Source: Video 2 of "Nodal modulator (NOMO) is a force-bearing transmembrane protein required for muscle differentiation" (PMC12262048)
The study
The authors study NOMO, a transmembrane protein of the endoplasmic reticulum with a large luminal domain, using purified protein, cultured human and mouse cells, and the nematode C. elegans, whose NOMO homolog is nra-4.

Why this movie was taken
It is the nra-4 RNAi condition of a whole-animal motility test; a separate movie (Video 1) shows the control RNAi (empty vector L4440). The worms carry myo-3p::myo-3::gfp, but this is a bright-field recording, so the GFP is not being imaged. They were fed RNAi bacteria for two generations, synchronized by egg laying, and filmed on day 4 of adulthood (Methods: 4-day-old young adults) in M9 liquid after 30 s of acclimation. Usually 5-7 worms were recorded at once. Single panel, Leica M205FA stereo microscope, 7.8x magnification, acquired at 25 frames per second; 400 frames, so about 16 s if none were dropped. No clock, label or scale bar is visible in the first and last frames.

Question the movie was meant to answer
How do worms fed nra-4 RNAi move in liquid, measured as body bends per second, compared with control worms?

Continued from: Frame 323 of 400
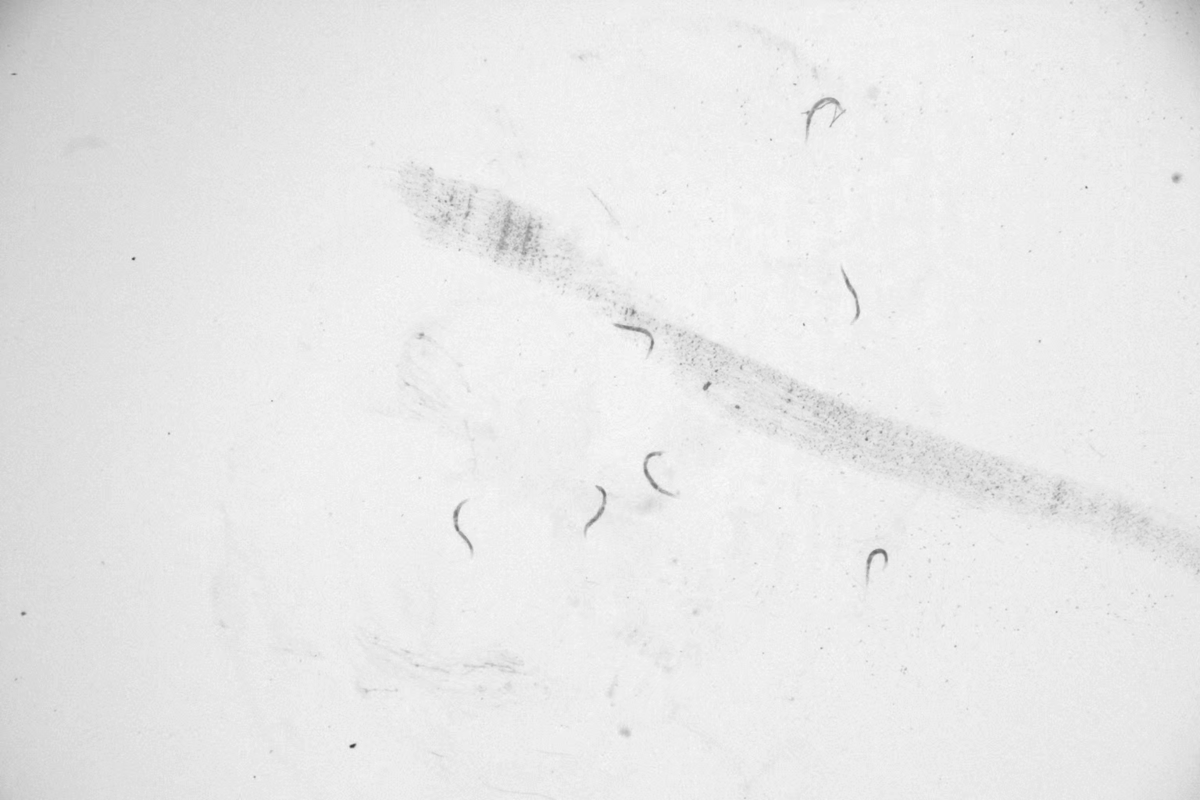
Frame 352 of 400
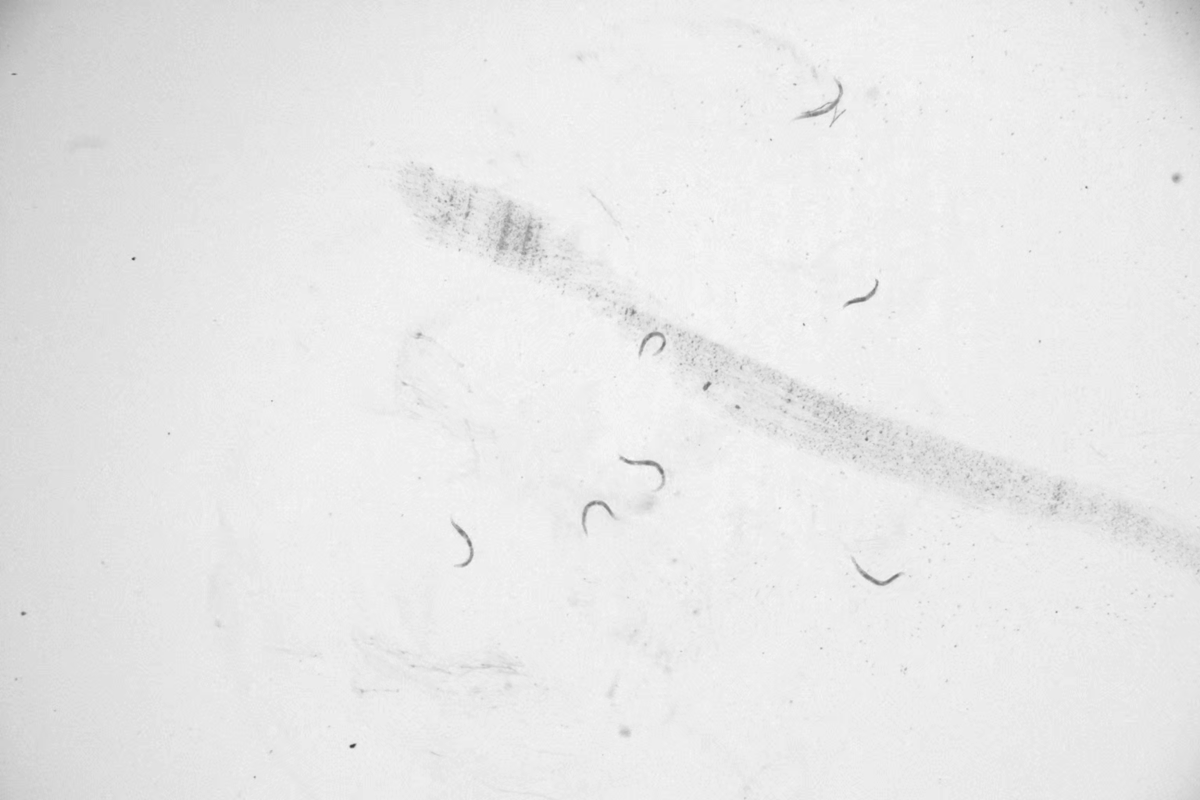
The motor circuit sustains regular switching in the left worm, which repeats hook and opposite C about every 0.56 s (about 1.8 cycles per second) for two further cycles. The animal that earlier stalled in coils has now kept this rhythm for over 2 s, strengthening the case for intermittent lapses. The uppermost worm runs a little faster, near 2.2. The right one of the central pair, by contrast, makes two deep hooks about 0.68 s apart (near 1.5), slower than before, again pairing depth with slowness. The lower-right worm unfolds from its hook onto a new axis, repeats a shallow bend after about 0.4 s, then straightens and bends again on the same side.

The pair's left worm winds into a tight ring, straightens within about 0.4 s and bends again along a rotated axis, as in a turn. The worm beyond the band shrinks to roughly half its apparent length for about 0.4 s, then regains much of it at a large angle to its former axis. This probably is bending out of the focal plane, so some turns may go uncounted as bends. At the narrow band, the worm deepens one arch over 0.4 s without reversing.

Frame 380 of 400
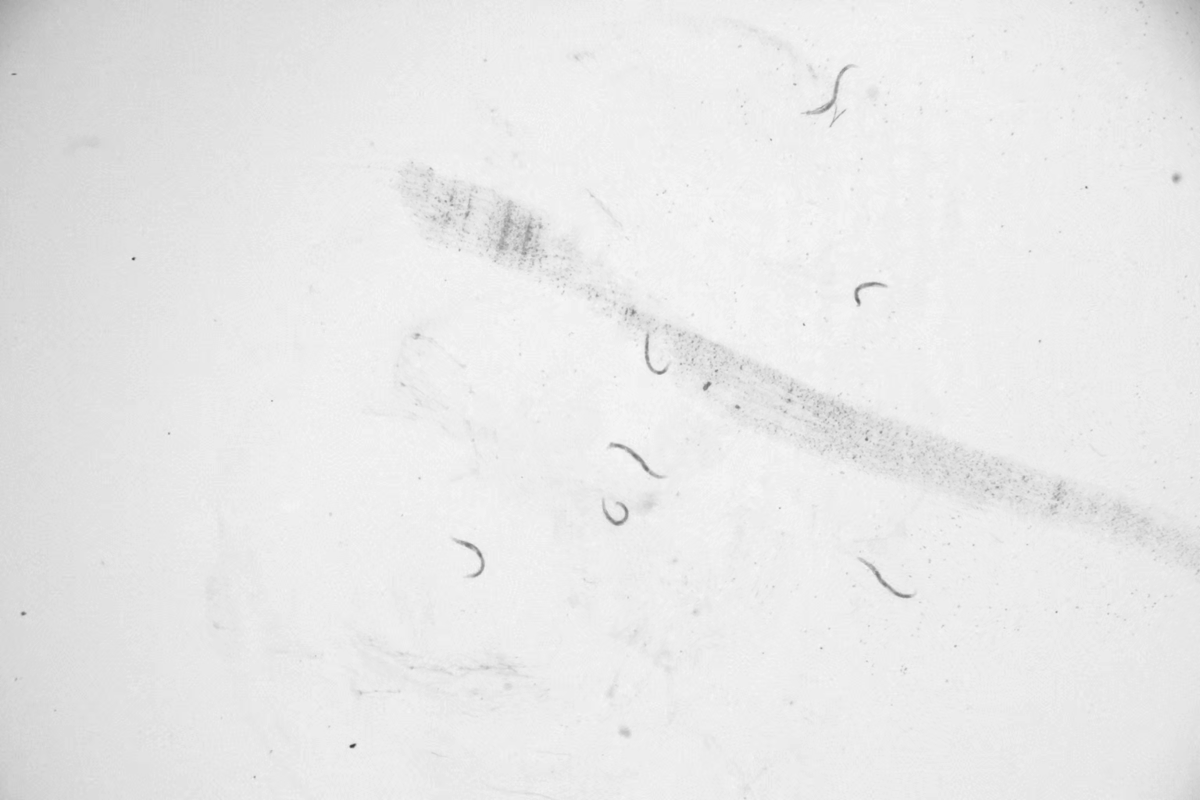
The motor circuit keeps the left worm switching muscle sides for two further cycles at about 0.54 s each (near 1.9 per second). More than 3 s without a coil makes lasting muscle damage in that animal unlikely. The uppermost worm keeps a similar or slightly faster pace, and the right worm of the central pair, bending more shallowly than before, repeats bends every 0.44-0.48 s (about 2.1-2.3 per second). Its partner opens a near-ring into a shallow S within 0.2 s, then curls toward a ring on the other side.

The worm at the narrow band shows a slower, one-sided bout: its arch partly relaxes and tightens again on the same side, and only after about 0.9 s does it hook the opposite way. Because the muscle relaxes before the side changes, delayed switching fits better than locked contraction. The lower-right worm alternates, curls and opens on a steeper axis, probably turning.

The worm beyond the band folds one end, looks nearly straight for about 0.6 s, then hooks. Within that spell the same end darkens and the body shortens, so it is probably bending out of plane. Wild-type swimmers are reported to insert such left-right bends and flip over (PMC12593005), so this need not be an nra-4 effect.

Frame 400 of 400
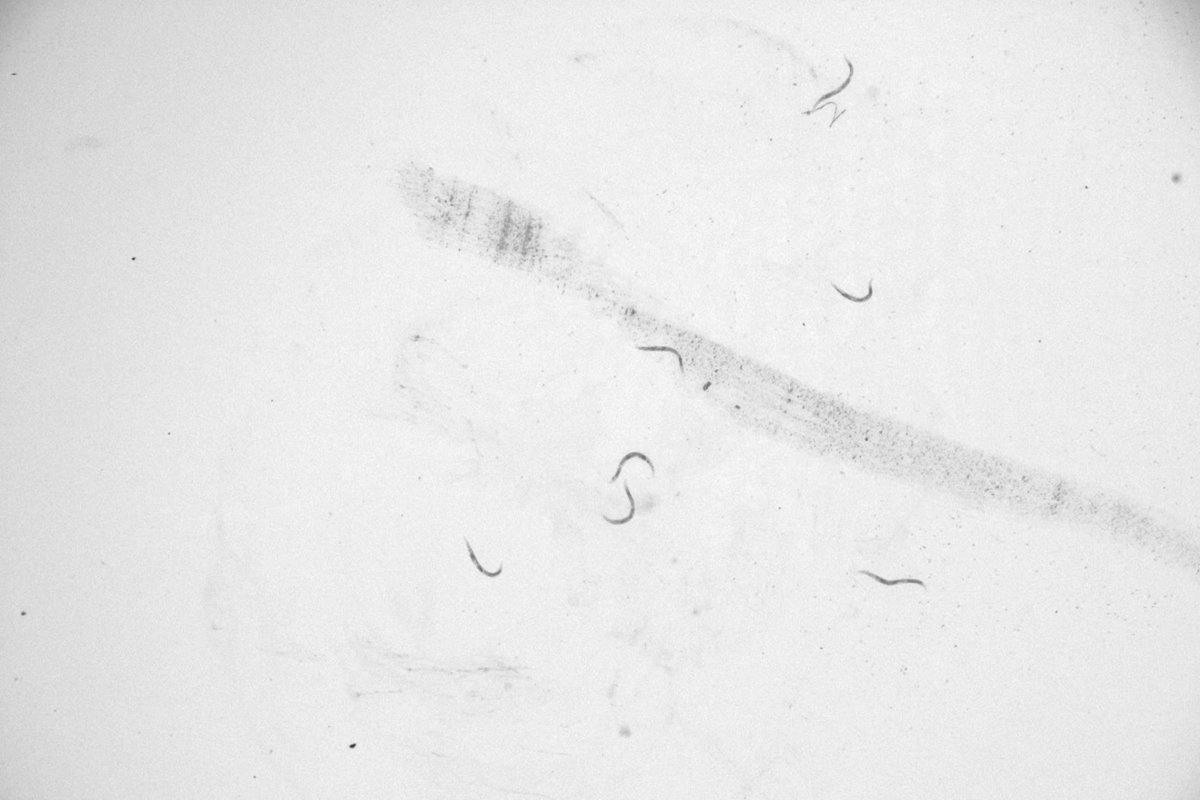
The motor circuit ends the recording still driving all seven worms, with no shared slowing over about 16 s. The left worm repeats both its bends in about 0.52 s (1.9 cycles per second), extending its coil-free run to roughly 5 s, and the uppermost repeats both in about 0.48 s. The right worm of the central pair slows to below 2, making deep arches with little or no opposite bend. Its partner opens a brief ring into an S within 0.16 s, then bends both ways.

The worm at the narrow band relaxes, bends again on the same side and only then hooks the opposite way, again like delayed switching. The lower-right worm nearly closes and reopens on a rotated axis, probably turning. The worm beyond the band shortens sharply and recovers within about 0.12 s, supporting out-of-plane bending.

Muscle in these nra-4 RNAi worms therefore still contracts and releases quickly, yet over the whole recording they complete fewer cycles than the control worms of Video 1, about 1.6 against 2.0 per second. Control worms coil as well, so coiling alone is not the difference.

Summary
Motor neurons alternately contract and relax dorsal and ventral body-wall muscle, bending each pressurized worm against its elastic cuticle. After two generations of nra-4 RNAi, all seven worms thrash throughout the roughly 16 s recording. Regular bouts mostly repeat the same bend every 0.4-0.56 s (about 1.8-2.5 cycles per second), with the shallowest bouts reaching about 2.8.

This rhythm is broken by tight curls, repeated same-side bends and near-straight spells. The left worm coils repeatedly, on either side, during the first 11 s, staying closed for at least 0.7 s at about 4-5 s. It then alternates steadily at about 1.8-1.9 cycles per second for the last 5 s. Other worms curl and reopen on rotated axes, probably turning. Coils usually open within 0.1-0.2 s, as they do in the control, so muscle lets go quickly, probably helped by opposing muscle and cuticle recoil. The group does not slow over time: the left worm speeds up, while the lowest worm (later the right one of the central pair) drops from about 2.5 to 1.75 cycles per second as its bends deepen.

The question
The nra-4 RNAi worms swim actively but complete fewer bends than the control worms of Video 1. Counting every clear bend over the whole movie gives about 1.6 full cycles per second (range 1.2-2.1 in seven worms) against 2.0 (1.85-2.2 in six control worms), or roughly 3.2 against 4.1 bends per second if each side counts separately. A typical cycle lasts 0.52 s against 0.44 s, and about a quarter of nra-4 cycles exceed 0.7 s, against about 6% in control. Both slower ordinary cycles and interruptions (clear in frames 77-151 and 323-400) therefore contribute.

The movie shows no paralysis or gross failure of muscle relaxation. One recording per condition cannot settle the size of the effect. The strictest bend threshold narrows the gap, rolling may hide bends, knockdown strength is not shown, and the movie cannot say whether muscle or nervous system is responsible.

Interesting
1. One worm's coiling is intermittent. The left worm stalls in rings, then swims for about 5 s without one. Two control worms also coil, one of them for about 0.4 s at a time, so coiling is not specific to nra-4 RNAi, though no control worm was coiled as long in total. A temporary lapse in side-switching, or adjustment to liquid after only 30 s, could explain it. Blind scoring of coil time over several minutes in both conditions, with calcium imaging of motor neurons and muscle, would test it.

2. Shallow bends are faster, in both conditions; the lowest worm shows this clearly, quick while shallow and slower once deep. At similar depth, however, the nra-4 worms still take slightly longer per swing (about 0.24 s against 0.21 s for moderate bends), so depth alone does not explain their lower rate. My confidence is moderate; tracking curvature and frequency cycle by cycle in more animals, recorded faster than 25 frames per second, would test it.

3. Curls often end on a new body axis, and one worm repeatedly looks shorter with one end darkened. Turning is likely and out-of-plane bending probable; wild-type swimmers are reported to insert left-right bends and flip over (PMC12593005). Two-angle imaging would separate these from true pauses; muscle- or neuron-specific nra-4 depletion could then locate the lost bends.

